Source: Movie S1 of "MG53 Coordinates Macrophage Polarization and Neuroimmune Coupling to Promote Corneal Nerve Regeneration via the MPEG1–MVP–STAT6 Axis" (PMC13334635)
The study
The authors study MG53 (TRIM72), an E3 ubiquitin ligase also found in the circulation, in a mouse model of corneal alkali injury, and use cultured macrophages to ask how MG53 supplied from outside interacts with these cells.

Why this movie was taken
It is the wild-type half of a pair. Wild-type immortalized bone marrow-derived macrophages (iBMDMs) were incubated with recombinant human MG53 labelled with Alexa 647 (shown in red) and filmed live by confocal microscopy at 37 °C and 5% CO2. The companion movie, S2, shows Mpeg1-/- iBMDMs. Red reports the labelled protein; no separate marker for cells, membrane or nuclei is described. Single panel, one frame every 10 min for about 10 h; the printed clock runs from 0 to 590 min. No scale bar is visible in the frames supplied, and the protein concentration for this movie is not stated.

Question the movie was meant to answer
How is the labelled MG53 distributed relative to wild-type macrophages, and does this change over the 10 hours?

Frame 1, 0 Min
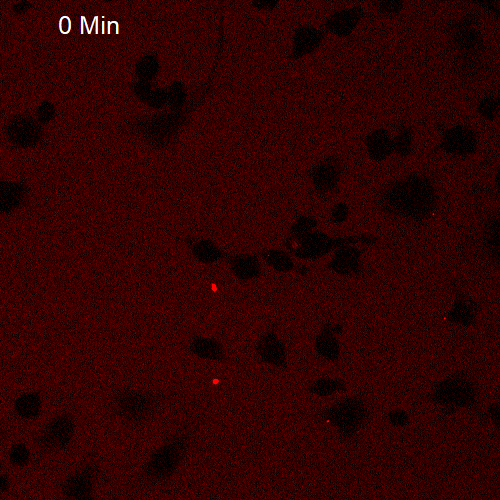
These wild-type macrophages sit in medium containing labelled MG53, and at this first time point their plasma membranes keep nearly all of it out. The soluble protein fills the space around them, while the cell bodies, which carry no marker of their own, appear as dark silhouettes. Most are compact or rounded and a few extend thin processes; the blurred ones probably lie partly outside the optical section.

Macrophages continually sample their surroundings by macropinocytosis and receptor-mediated endocytosis, and engulf particles by phagocytosis, passing cargo through endosomes to lysosomes. MG53 is known from other work to bind phosphatidylserine and gather at injured membranes, so it could also attach to the cell surface. Perforin-2, the Mpeg1 product, is a pore-forming protein reported to let endocytosed cargo escape into the cytosol in dendritic cells, which makes the comparison with Mpeg1-/- cells informative.

The movie can therefore distinguish continued exclusion, a surface rim, vesicle-like puncta or diffuse filling of the cell. No rim or general internal signal is evident yet. A few intense specks, some in open medium and one against a clustered cell, are probably protein aggregates or labelled debris; this single frame cannot show whether that one has been internalized. Later signal will trace the dye, which may outlast intact MG53.

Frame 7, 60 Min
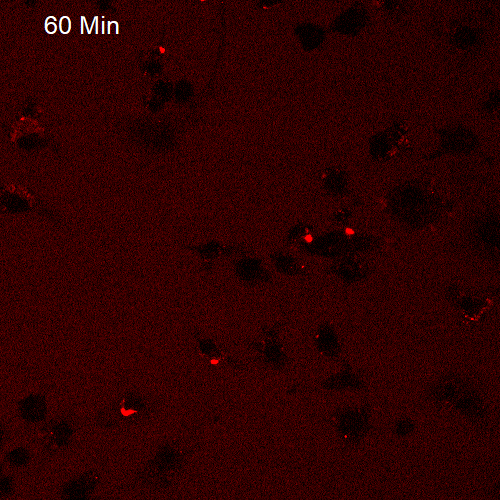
Within the first hour some macrophages begin to concentrate MG53 into puncta, most likely by endocytosis or macropinocytosis. In a cell near the left edge, granular signal appears within about 10 min and builds up to one side of a region that stays dark, probably the nucleus; by 60 min a neighbour at that edge and two cells on the opposite side show similar grains. Discrete grains fit endosomes better than a continuous surface coat, though patches bound to the membrane or its ruffles could look alike without a membrane marker. Most other cells carry few or no puncta, and cell interiors show no clear diffuse filling.

Macrophages also capture the larger aggregates. One macrophage holds a speck at its edge from 10 min onward, and another carries a curved mass from about 30 min. Two more bright aggregates lie against cells of the central cluster by 30 min and stay with them, one where a faint speck already sat at the start. These probably represent adhesion or early phagocytosis, but engulfment is not resolved. Plenty of soluble MG53 remains outside.

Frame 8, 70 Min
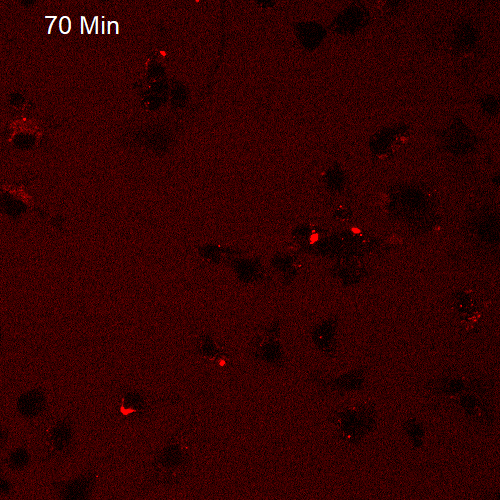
Uptake of MG53 is spreading to more of the wild-type macrophages, still as separate small packets. Sparse grains now appear in the stacked cluster and around the large macrophage in the lower right, while the early-loading cells at the left edge keep their granular zone on one side of a dark, probably nuclear, region. Cells evidently differ in pace, perhaps because of differences in ruffling or endocytic activity.

In a central macrophage, a punctum at the cell edge at 60 min is replaced by one within the dark silhouette. This fits inward movement of an endosome, but it could be a different punctum, or one lying on the membrane above or below the cell. The macrophage near the right edge has its grains scattered more widely, consistent with vesicle movement or cell reshaping.

The larger aggregates stay with their cells, without resolved engulfment. Silhouettes remain dark between puncta, so there is no evidence of cytosolic release.

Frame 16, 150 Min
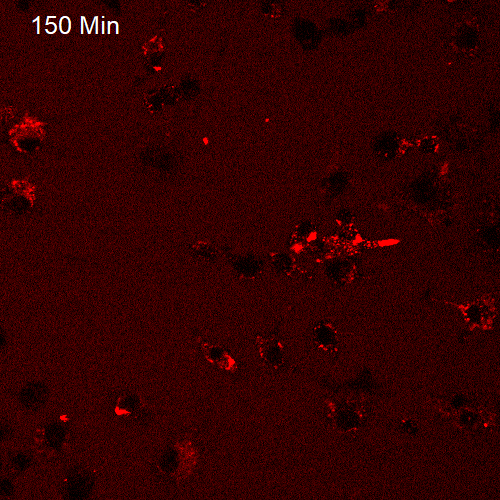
Uptake of MG53 has become the common behaviour among these wild-type macrophages, and it builds by accumulating packets rather than by filling the cells evenly. In the central cluster, scattered grains appear by 100-110 min and crowd the cell bodies by 150 min. Several isolated cells now carry grains around a dark, probably nuclear, region, and one in the lower right carries them around two. This fits continued endocytosis outpacing loss of the dye, with cargo collecting in endosomes and probably lysosomes.

The macrophage below the cluster that held a speck now has a bright mass within its granular body, which strengthens the case for engulfment. The curved mass elsewhere barely changes, and near the lower left another speck comes to rest against a macrophage by 110 min, when that cell already has grains on its other side. Beside the central cluster, a faint patch at 80 min becomes a bright rod joined to the cells by a string of grains; it may be a loaded cell process or captured aggregate.

A cell near the bottom gains hazier signal on one side, perhaps unresolved vesicles or a ruffle; cytosolic release is not established. Some neighbours remain largely dark, so uptake is still uneven.

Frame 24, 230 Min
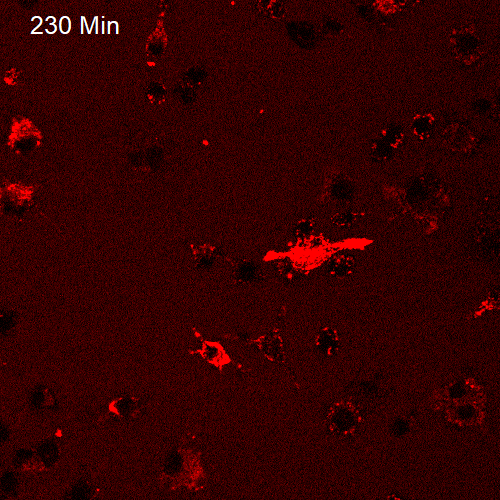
The macrophages keep adding MG53 to their internal stores, and one cell in the central cluster pulls far ahead of its neighbours. Its grains multiply between a left-hand clump and the right-hand rod, a continuous granular body links the two by 180-190 min, and by 220-230 min it is a nearly solid mass with two arms. The arms change length and thickness, so the rod now looks more like a loaded cell process than a captured aggregate. A bright aggregate that had lain against the neighbouring cell meets this granular body at 180-190 min and is no longer distinct by 200 min, so phagocytosed material may add to the load. Gradual crowding of grains favours packed endosomes and lysosomes over sudden membrane rupture; the signal is probably saturated, so solid brightness does not show cytosolic release. Surface-bound protein could contribute.

A wild-type macrophage also appears to divide. Beyond the broad macrophage near the cluster, a large, rounded, mostly dark cell with grains along one side becomes two smaller adjacent bodies by 190 min, each with some grains. This fits mitosis and cytokinesis, though no DNA marker confirms it.

The macrophage below the cluster, which held the speck, now has signal around a dark, probably nuclear, region and out into short processes. Adjoining cells keep separate grains and a few remain mostly dark, despite sharing the same medium, so uptake capacity probably differs between cells.

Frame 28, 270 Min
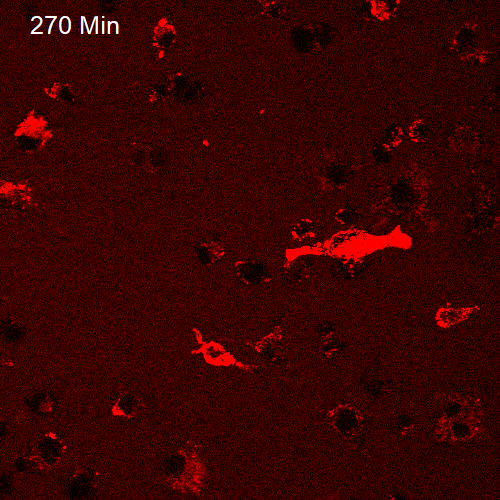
The most heavily loaded macrophage now crawls through the central cluster carrying its MG53, which settles that the former rod is part of a living cell. Its leading arm advances steadily and broadens, probably as an actin-driven lamellipodium, while the trailing arm draws in mainly between 250 and 260 min. Neighbours shift much less and two free aggregates stay put, so stage drift is not the cause. Dark gaps among the grains in its body argue against uniform filling, although saturation hides detail elsewhere.

A macrophage in the row below the cluster appears to divide with its cargo aboard. At 240 min it is round, with grains on opposite sides of a dark interior; by 250 min two small bodies lie in its place, each with grains, and they stay adjacent to 270 min. This fits mitosis followed by cytokinesis, with vesicles kept away from the spindle region, though no DNA marker confirms it.

Another loaded macrophage enters from the right edge, extends arms, then pulls into a tapered shape with its grains still aboard. Cargo that travels through such reshaping is probably mostly internal, and loading has not stopped these cells moving. Dark, probably nuclear, regions persist in many cells.

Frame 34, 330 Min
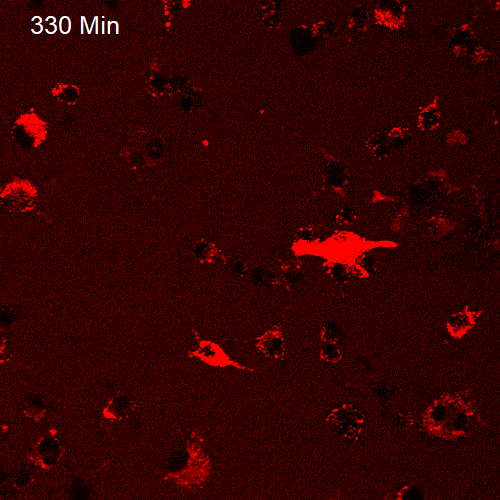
The heavily loaded macrophage stops advancing, slips back slightly and reshapes, so the crawl seen earlier was not sustained migration. Its former leading arm shortens sharply by 300 min and re-extends as a thinner process, while the opposite arm thickens and a lower projection comes and goes. This probably reflects actin-driven protrusion and contraction. Its body looks more solid by 330 min, but saturation prevents distinguishing packed vesicles from released protein.

Another macrophage appears to divide. To the left of the heavily loaded cell, a large round cell is rimmed with grains at 280 min, and by 290 min two smaller dark bodies lie in its place, each with a few grains. Rounding followed by separation again fits mitosis and cytokinesis, without a DNA marker to confirm it.

The loaded macrophage near the right edge rounds up, elongates, partly leaves the field, and apparently returns as a compact cell, still carrying grains around a dark, probably nuclear, region. Its repeated reshaping without evident loss of cargo strengthens the case for internal storage.

In the lower right, grains crowd around two dark regions that move together, suggesting a binucleate macrophage, although two closely joined cells remain possible. Elsewhere loading stays uneven, and the persistent dark regions give no sign that MG53 enters nuclei.

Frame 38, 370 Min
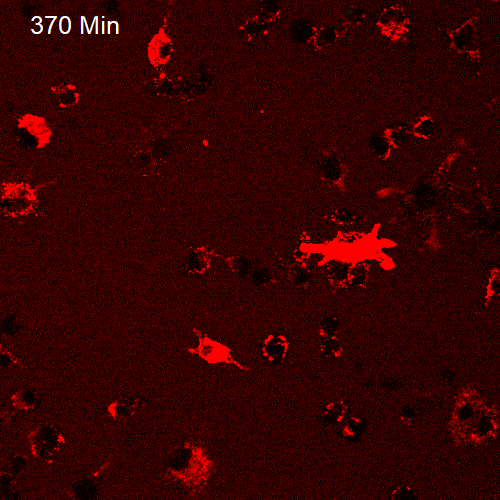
Another wild-type macrophage appears to divide and share its MG53 stores between two daughters. Well below the central cluster, a grain-filled cell tightens into a compact sphere by 350 min, and by 360 min two smaller cells lie side by side in its place, each carrying grains. Rounding followed by separation fits mitosis and cytokinesis, as in the earlier presumed divisions, although without a DNA marker a second cell emerging from another focal plane cannot be fully excluded. If this is division, inherited cargo can contribute to a cell's load, division lowers the load per cell, and the amount of MG53 present does not block proliferation.

Another loaded macrophage crawls in from the top edge trailing a thin process, with signal surrounding a dark, probably nuclear, region. The brightest macrophage stays in place but sprouts several arms, one ending in a swollen tip by 370 min. The lower-right cell moves with both dark regions still paired, strengthening the binucleate reading. Between grains, many cells stay dark, still without clear cytosolic filling.

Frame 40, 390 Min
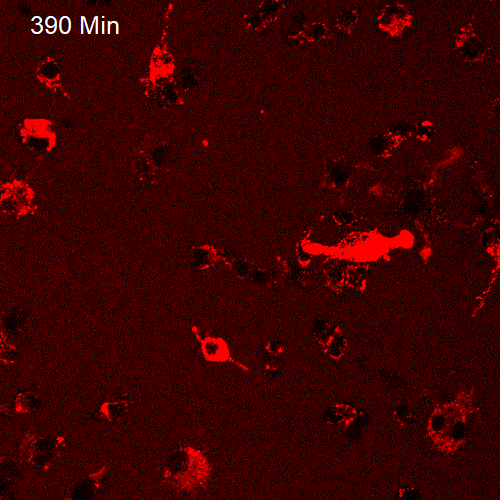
A further wild-type macrophage appears to divide with its MG53 cargo aboard. Just beside the tapered, heavily loaded cell, a rounded macrophage holds its grains at the periphery around a dark interior. By 380 min it is narrower, with the grains along two opposite sides, and by 390 min two smaller bodies lie in its place, each carrying grains. This sequence fits mitosis, with the spindle region excluding vesicles, then cytokinesis, though no DNA marker confirms it. It supports the earlier reading that loaded cells can still proliferate and dilute their stores.

The brightest macrophage withdraws most of its arms and lengthens one swollen process away from its body, suggesting renewed polarization. The right-edge cell extends a thin process lined with discrete grains, consistent with vesicles entering the protrusion. The lower-right macrophage shifts with both dark regions still paired. In the tapered cell a sharply dark nuclear region persists despite heavy loading, so MG53 still shows no nuclear entry.

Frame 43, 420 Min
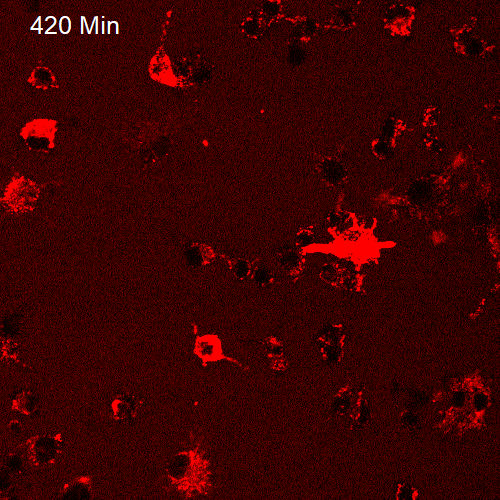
The brightest macrophage gives up its brief polarity: its swollen process extends farther by 400 min, withdraws by 410 min, and several short protrusions surround the body by 420 min. This alternation suggests exploratory actin-driven protrusion without a stable front, although changing focus may hide parts of its arms. Individual grains remain visible at its margin, while its saturated centre still cannot reveal where MG53 sits.

The two presumed daughters beside the tapered cell stay adjacent and become larger in the optical section, each keeping grains, as expected if they are respreading after cytokinesis. The lower-right macrophage projects a granular process by 410 min, then withdraws it and broadens, its two dark regions still paired.

Above the brightest cell, hazy MG53 signal shifts around a broad macrophage with a dark central region, briefly forming an arc. This may mark mobile ruffles, a possible route for macropinocytosis, or out-of-focus vesicles. Dark, probably nuclear, regions remain excluded.

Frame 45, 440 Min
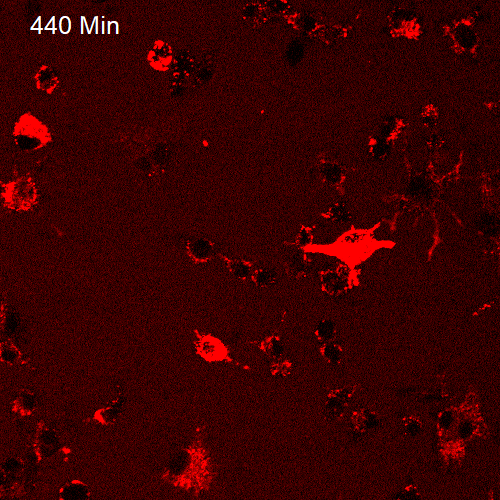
The broad macrophage above the brightest cell reorganizes its edge: its hazy patches give way to arm-like segments by 430 min and thin, branched, MG53-lined processes by 440 min. The cell may have drawn in a thin sheet and left arms or retraction fibres, so ruffles are no longer the only likely source of the haze, though a shift in focus could also reveal processes already there. Their lining could be vesicles or surface-bound protein.

The loaded macrophage near the top shortens its process by 430 min and is round by 440 min, its cargo still aboard as bright clumps around dark patches. Rounding may precede mitosis or simply follow detachment; no division is seen.

The brightest macrophage trades its short protrusions for a smoother body with a few thick arms, and one arm pushes down beside a pair of grain-edged neighbours that have lain side by side beneath it for the past hour. The neighbours keep separate outlines and grains, so no transfer of MG53 is evident. Dark, probably nuclear, regions still exclude MG53.

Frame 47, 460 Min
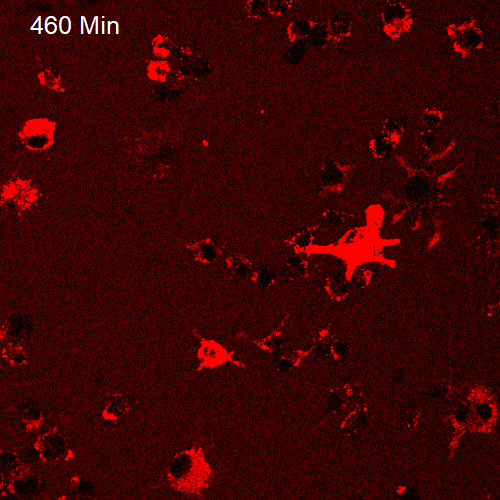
The rounding seen near the top resolves into a probable division: the loaded cell stays spherical at 450 min, and by 460 min two smaller bodies occupy its place. Both hold abundant MG53, the lower one as a ring around a dark centre. This fits cytokinesis with vesicles partitioned to both daughters, and favours mitosis over simple detachment. The upper body looks smaller, but one optical section cannot show whether the cargo was shared equally.

The brightest macrophage pushes out a new arm on its upper side by 450 min, which thickens into a blunt lobe while its opposite-facing arms persist, so several protrusions still compete. The broad macrophage above replaces its branched processes with shorter, thicker ones. That turnover favours active protrusions over passive retraction fibres alone. Of the presumed daughters beside the tapered cell, the lower one moves away from its sister and stretches a grain-lined process to the neighbouring cells by 460 min, so it is motile soon after division. The lower-right macrophage sends out a long granular process, then largely withdraws it within 10 min, its dark regions still paired and free of obvious MG53.

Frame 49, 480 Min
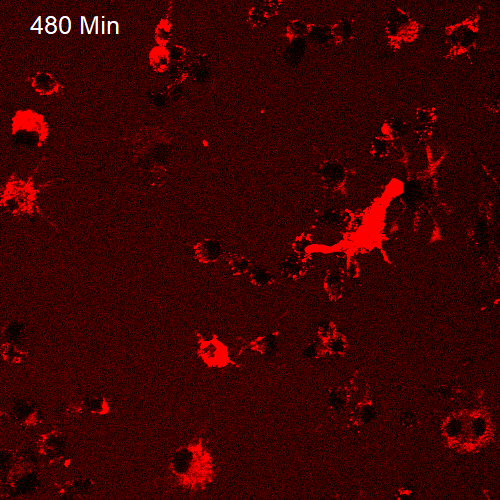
The brightest macrophage now settles the competition among its protrusions and repolarizes. Its upper lobe flares into a broad, blunt front by 470 min and then advances to the dark central body of the neighbouring broad macrophage by 480 min. Meanwhile the side arms thin or withdraw, and the opposite arm persists like a tail. This probably reflects actin-driven protrusion concentrated at one end. The neighbour's body stays dark where the two cells meet, so no transfer of MG53 is evident, though the cells may simply overlap at different depths.

The presumed daughters near the top remain touching but shift upward together; the upper one elongates and extends a thin process, as expected of a cell respreading after division, with its cargo retained. The lower-right macrophage rounds into a single oval outline, with grains encircling both dark regions and lying between them, which strengthens the binucleate reading. The granular cell at the left edge sends out long, thin processes. Dark, probably nuclear, regions still exclude MG53.

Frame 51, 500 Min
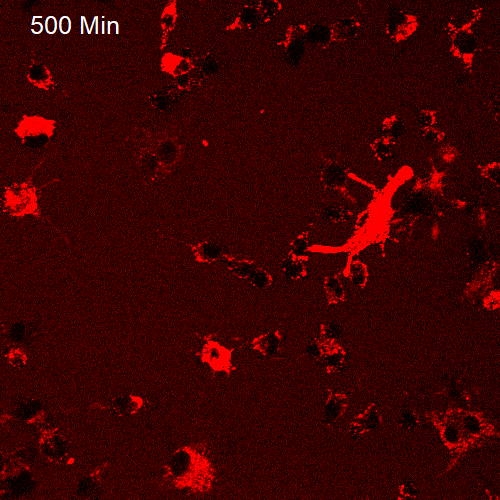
The brightest macrophage keeps its long axis but does not commit to one front. Its body shifts and narrows toward the upper lobe, which slides past the broad neighbour's dark central region while the tail remains. A granular stub on its side at 490 min becomes a straight arm by 500 min, ending beside another macrophage. This fits renewed actin-driven branching; contact is possible, but that cell shows no sudden gain of MG53. The broad neighbour's branched processes shorten into hazy patches, through retraction or a change in focus.

The presumed daughters near the top draw apart by 500 min, the upper one elongated with a thin process still pointing toward its sister. Both retain their cargo, which supports completed division. Near the lower left, a macrophage crawls steadily away from its neighbours, its concentrated MG53 travelling ahead of its dark, probably nuclear, region. The lower-right cell respreads from its oval shape into angular processes, with both dark regions still paired.

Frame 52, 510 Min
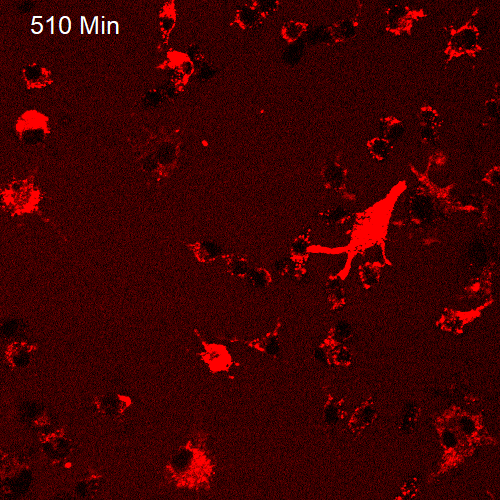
The brightest macrophage abandons the straight side arm it had just built. The arm is gone within 10 min, and the neighbour it reached shows no clear gain in MG53, so brief contact, if it occurred, left no detectable transfer. Its upper lobe shortens and narrows while the body broadens, and a thin new arm appears among those at the opposite end. This probably reflects actin-driven protrusion and contraction shifting back toward that end. The broad neighbour again shows branched, MG53-lined processes where patches lay, so those patches need not have meant retraction; focus may contribute.

At the right edge, a compact, loaded macrophage apparently crawls inward, its grain-edged body leading and a thick, MG53-rich tail stretching back toward its former position.

In the tapered cell, grains now obscure most of the dark nuclear region. Vesicles above or below the nucleus, or a focus change, explain this more readily than nuclear entry, since other nuclear regions remain dark.

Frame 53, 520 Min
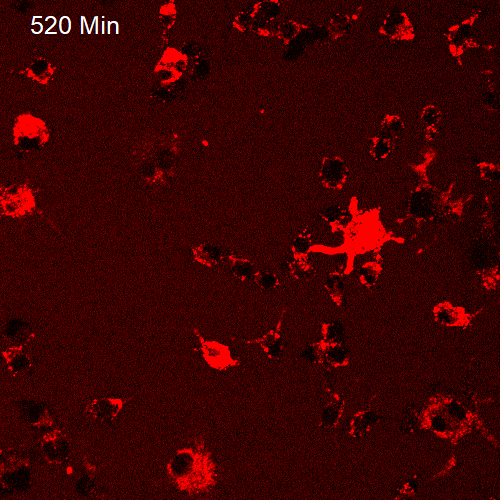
The brightest macrophage loses its polarity again. Its upper lobe, a long blunt front at 510 min, is withdrawn by 520 min, and the body broadens into a star with short arms on several sides. Only the arm reaching the neighbour on its left clearly keeps its length, perhaps because it is better anchored. This probably reflects actomyosin contraction where adhesions release, with new protrusions starting elsewhere.

The loaded macrophage near the right edge pulls in its thick tail, leaving a thin strand, and gathers its MG53 around a dark, probably nuclear, region, as expected of rear retraction during crawling.

Above the brightest cell, an irregular macrophage becomes round, with grains ringing a wide dark interior. This resembles the earlier presumed dividing cells, so mitotic rounding is possible, but no division is seen.

The lower-right macrophage draws back, leaving an MG53-bearing strip apparently separate from its body, either a shed fragment or a process whose link lies out of focus. Its dark regions stay paired.

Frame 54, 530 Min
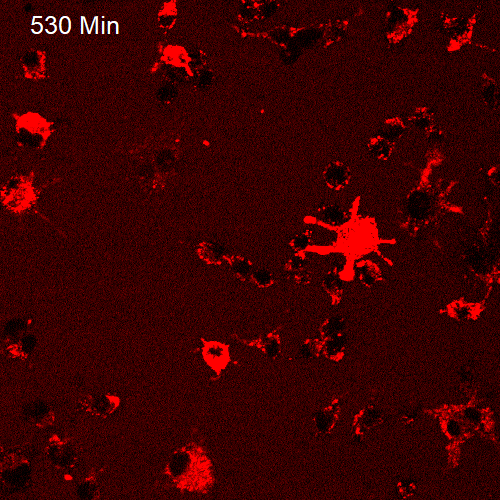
The brightest macrophage goes from an uneven star to a rounder body with arms radiating in several directions, still without a dominant front. Within 10 min a new arm with a swollen tip reaches out on the upper left, the lower arm's tip swells, and thin arms extend on the right. This probably reflects local actin-driven protrusion around a contracted body. Neighbours touching or overlapping its arms keep separate grains, so transfer of MG53 is still not evident.

The lower-right macrophage respreads into angular processes, one reaching down to where the isolated MG53-bearing strip lay. That favours a process whose link was out of focus over a shed fragment, although the cell could have recaptured one. Its paired dark regions persist.

In the tapered cell, the dark nuclear region is clear again, supporting overlying vesicles or a focus change rather than nuclear entry. The rounded macrophage above the brightest cell remains spherical with peripheral grains; it has not divided, so mitosis remains only a possibility.

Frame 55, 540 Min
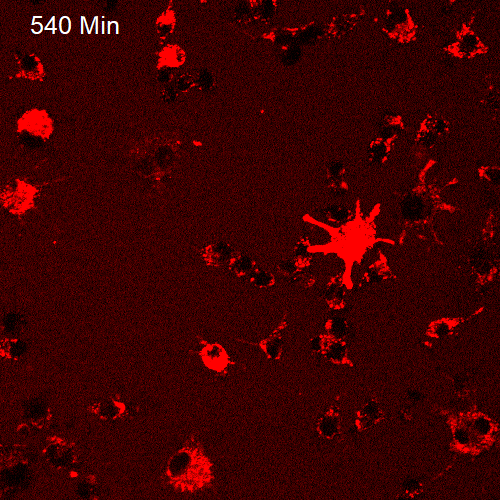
The macrophage that rounded up above the brightest cell now appears to have divided, another probable division among these loaded cells. Where one sphere ringed by grains lay at 530 min, two smaller dark bodies sit one above the other at 540 min. This fits cytokinesis and favours mitosis for the earlier rounding. The lower body holds more visible MG53, so the vesicles may have been shared unequally, though one optical section could miss cargo in the upper one.

The brightest macrophage stays multipolar: a new arm extends at the upper right, a thin lower-right arm disappears, and the lower arm loses its swollen tip. The macrophage near the right edge crawls farther inward, trailing a thin, grain-bearing tail, probably a retracting rear. The lower-right cell withdraws its angular processes and becomes more oval, with grains around both dark regions, consistent with repeated spreading and contraction. Dark, probably nuclear, regions still exclude MG53.

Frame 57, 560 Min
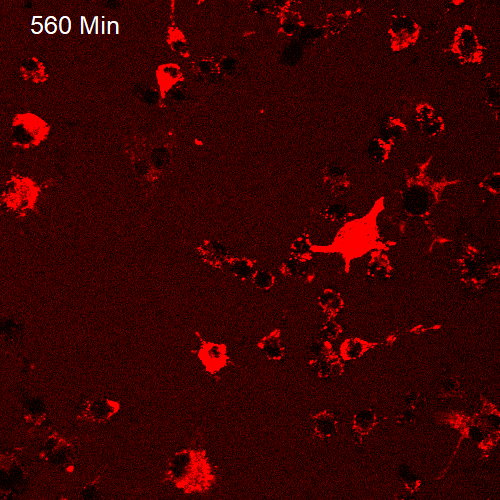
The brightest macrophage consolidates its protrusions, going from a many-armed star to a three-armed cell. By 550 min its upper-left arm is gone, the lower one has shortened and a thick upper-right arm dominates; the left arm, ending at a neighbour, again persists, supporting firmer anchorage there. This probably reflects actomyosin contraction with protrusion focused on fewer sites. Small dark gaps in its bright body suggest MG53 does not fill it uniformly.

The loaded macrophage from the right edge speeds up and reaches the cells below the brightest one. Its tail first stretches with the tip nearly fixed, then follows by 560 min as a beaded strand, as expected when rear adhesions release. Its MG53 travels around a dark, probably nuclear, region.

The latest presumed daughters are clearly two cells at 550 min, each with a grain-lined edge, which supports the division and weakens the suggestion of unequal sharing. By 560 min they press together and grains blur their border, but two dark regions remain. The lower-right macrophage becomes angular and extends a thin process.

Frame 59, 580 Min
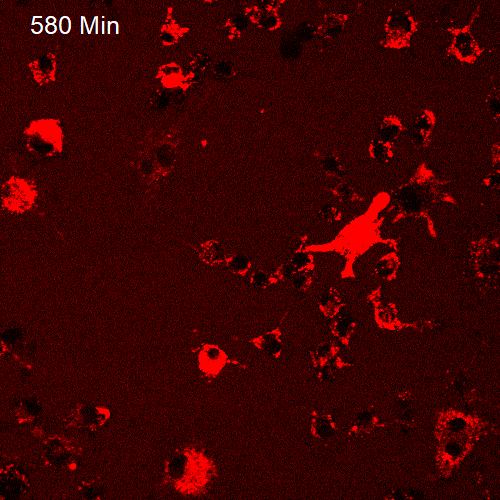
The loaded macrophage that had crawled in from the right edge reverses almost as soon as it reaches the cells below the brightest one. By 570 min it has moved back along its former tail as a compact body, and by 580 min it bends between two opposing processes. The old tail may still have been anchored, so that contraction pulled the body back or protrusion resumed there; its MG53 grains travel with it.

The brightest macrophage remains multipolar: its upper-right arm swells into a blunt lobe, its lower arm lengthens with a flared tip, and the left arm persists. Above it, the presumed daughters from 540 min separate again, one above the other and each with its own grains, which further supports completed division.

In the lower-right macrophage, the long thin process is gone by 570 min and a side lobe draws in by 580 min. Grains then fill one continuous outline around and between the two dark regions, again favouring a binucleate cell with MG53 in vesicles and kept out of nuclei.

The granular left-edge macrophage rounds up; no division is seen. Soluble MG53 remains outside the cells.

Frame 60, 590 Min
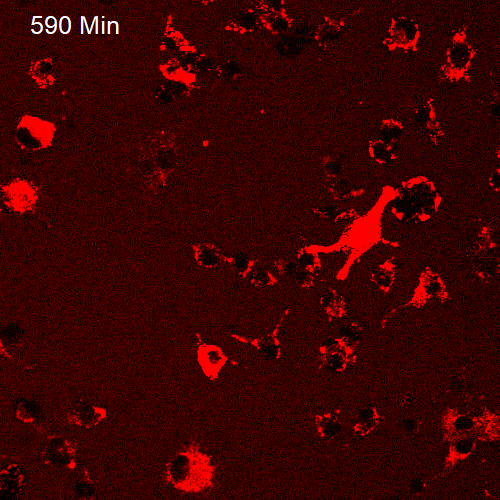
The broad macrophage beside the brightest cell rounds up, drawing in its branched, MG53-lined arms within 10 min. It is now a large sphere with bright clumps around its edge and an interior darker than the medium. This resembles the presumed dividing cells earlier, so mitotic rounding is likely, but the movie ends before any division. The brightest macrophage's upper arm lengthens and thins until its tip meets this sphere, while its lower arm extends and its left arm persists; no transfer is evident.

The macrophage that reversed crawls farther back, now trailing a thin tail toward its bent position, so the reversal was renewed migration as well as any recoil. The lower-right cell respreads with its dark regions still paired.

Over 10 hours, wild-type macrophages thus move MG53 from medium into uneven, mostly vesicle-like stores. Nuclei appear excluded and soluble protein remains outside; cytosolic release is not demonstrated, but saturation and the lack of compartment markers cannot rule it out.

